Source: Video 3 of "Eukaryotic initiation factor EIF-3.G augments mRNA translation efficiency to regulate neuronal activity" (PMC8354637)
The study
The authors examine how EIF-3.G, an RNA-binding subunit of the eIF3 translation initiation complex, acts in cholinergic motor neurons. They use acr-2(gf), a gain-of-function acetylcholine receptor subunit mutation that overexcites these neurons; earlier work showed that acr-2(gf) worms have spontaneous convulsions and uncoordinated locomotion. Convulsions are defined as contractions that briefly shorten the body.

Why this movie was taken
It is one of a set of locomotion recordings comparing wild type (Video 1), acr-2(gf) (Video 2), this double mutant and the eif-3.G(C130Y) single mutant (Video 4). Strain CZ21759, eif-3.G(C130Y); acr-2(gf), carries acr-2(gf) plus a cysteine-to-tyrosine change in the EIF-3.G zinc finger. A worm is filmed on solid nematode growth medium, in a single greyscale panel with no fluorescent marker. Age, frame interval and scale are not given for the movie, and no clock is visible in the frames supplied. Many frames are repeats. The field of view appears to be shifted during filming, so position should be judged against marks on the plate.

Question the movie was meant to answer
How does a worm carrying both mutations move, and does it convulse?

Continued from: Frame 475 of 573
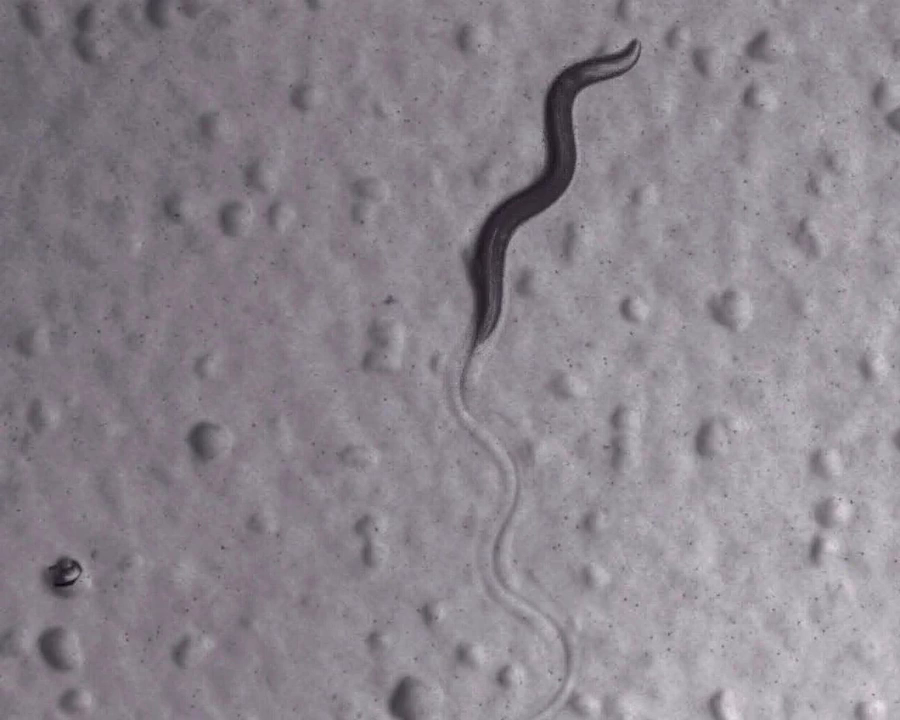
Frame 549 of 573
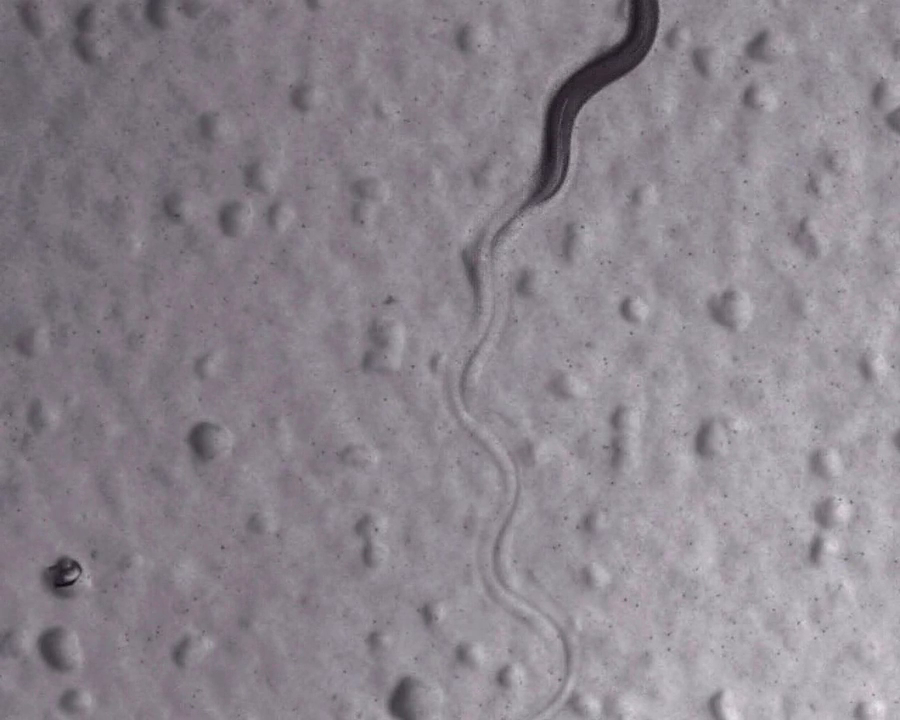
The ventral cord keeps passing the wave tailward as the worm crawls out of view, nose first. The small turn that the nose tip had started becomes a full body bend, which the dark gut now fills at almost the same spot on the plate. This suggests that a head-initiated turn is relayed faithfully into the trunk. The bend formerly behind the pharynx also holds its place and now lies in the rear body, while the last bend remains only as groove. The tail advances about two-fifths of a body length, cutting slightly inside the track.

That looks like more than in the previous interval, but the image at the start of this one had been repeated for several frames; allowing for that, the worm keeps essentially the same pace. Nothing therefore points to a shortening that pulled the tail forward, although with the head gone whole-body length can no longer be checked. Fixed bends and persistent alternation in the visible trunk argue against a generalised contraction. The late run still fits dampened overexcitation, but this stretch is weaker evidence against convulsions than the intervals with the whole worm in view.

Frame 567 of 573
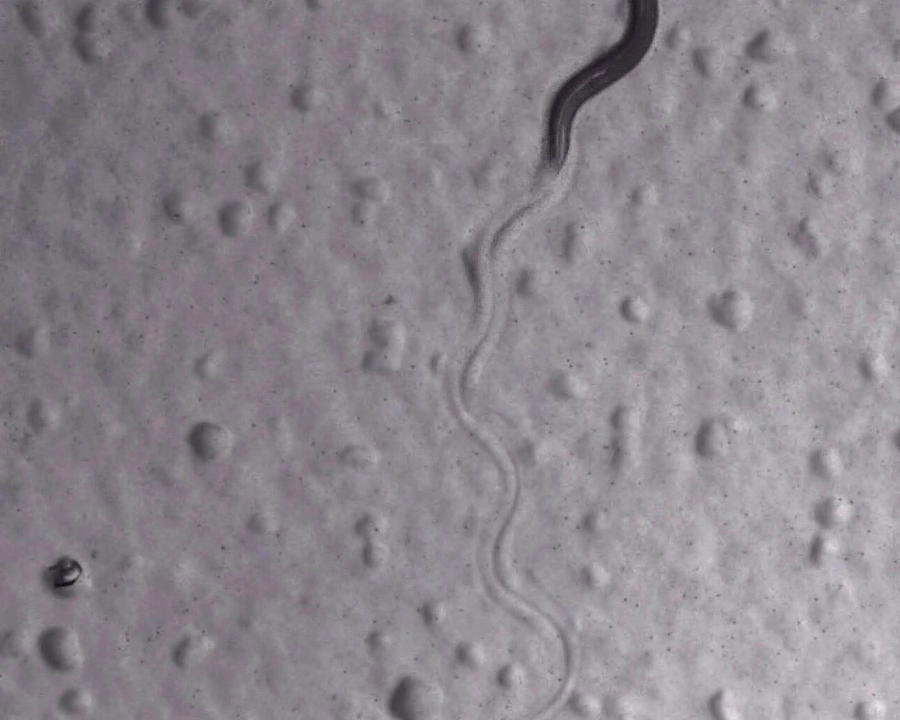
The ventral cord carries the last visible half-wave toward the tail as the worm keeps crawling out of view. The tail follows the trunk around its rear bend, drawing forward by roughly a tenth of the body length estimated earlier and exposing fresh groove. The gain comes in two similar steps because the recording refreshes only twice here, so it shows direction better than speed. The two trunk bends hold their places on the plate, so the rear segments still repeat the posture of those ahead, and the tail cuts only slightly inside the track.

The pace is at least that of the preceding interval, and the tail never slides back as it might if a shortened body re-extended. This favours sustained crawling over a brief contraction, although the hidden head prevents a length check.

The long, smooth groove records coordinated dorsal-ventral alternation despite acr-2(gf). No convulsion was evident in the frames seen, which fits C130Y dampening overexcitation, but attributing that to C130Y requires the single-mutant recordings.

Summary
Head circuits start each dorsal-ventral bend, and ventral cord motor neurons probably relay it tailward, exciting muscle on one side while the opposite side relaxes. Pushing against the agar, these bends move the worm forward. In earlier work acr-2(gf) hyperactivated the cholinergic neurons and silenced the GABAergic neurons they drive [PMC2787625]; here C130Y alters a translation factor in the same animal.

The movie shows one forward run of about three body lengths along the path, with no reversal in the images. Each bend stays nearly fixed on the agar as the body slides through it, leaving a smooth groove. The worm crawls fastest up to about frame 203, at roughly 0.7 body length per 100 frames. It slows to less than half that pace between about frames 203 and 310, nearly pausing twice, then settles at about 0.5 to the end. Trunk bends become shallower, from turns of about 125 degrees at the start to about 60 by frame 475. The nose travels about two body lengths in a straight line between frames 1 and 403. By frame 549 the head is out of view.

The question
This worm crawls forward with coordinated, low-slip waves, and I saw no convulsion. Where the worm is sharp and wholly in view (frames 1–79, 108–165 and 240–475), length along the curve stays constant within about 3%, apart from errors in finding its ends. In the acr-2(gf) recording (Video 2) the worm advances haltingly with uneven bends, and near frame 999 both ends draw in and the body shortens by close to a tenth before recovering. A shortening of that size would have shown here if caught. Frames 185–225 are weaker because of blur, and frames 549–567 lack the head.

The recording refreshes only about once every ten frames, so very brief twitches could be missed, and without a time scale no convulsion rate can be given. The result fits C130Y dampening acr-2(gf) overexcitation. Later work reports that such zinc-finger mutants suppress acr-2(gf) convulsions, acting within the cholinergic motor neurons through mRNAs with GC-rich 5′ untranslated regions [PMC11184513]. This movie shows the behaviour only, not that mechanism.

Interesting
1. The trunk keeps advancing while the head hooks sideways (frames 185–203 and 331–403). Head steering may be partly uncoupled from trunk thrust; SMDD neurons are known to drive head bending [PMC6010301]. I am fairly sure of the movement, not of the circuit. Curvature kymographs, with optogenetic inhibition of head or B-type motor neurons, could test it.

2. Bends lose about half their depth during the run, and one flattens as it passes through the trunk (frames 331–403). The late bends, near 60 degrees, are close to the wild-type worm of Video 1 (median 54), and the single mutant of Video 4 bends more (74). Because one worm covers this whole range, I would not read the change as reduced cholinergic drive. Comparing amplitude at matched speed in many worms of all four strains would help.

3. The worm slows and nearly pauses between about frames 203 and 310 without shortening, and its head cycle lengthens from about 75 to 120 frames. The moving plate, raised marks at the nose, or a fluctuation in motor drive could each explain it. The slowing is clear, its cause is speculative. Timed tracking on smooth, still plates, with calcium imaging of cholinergic motor neurons, could separate these.

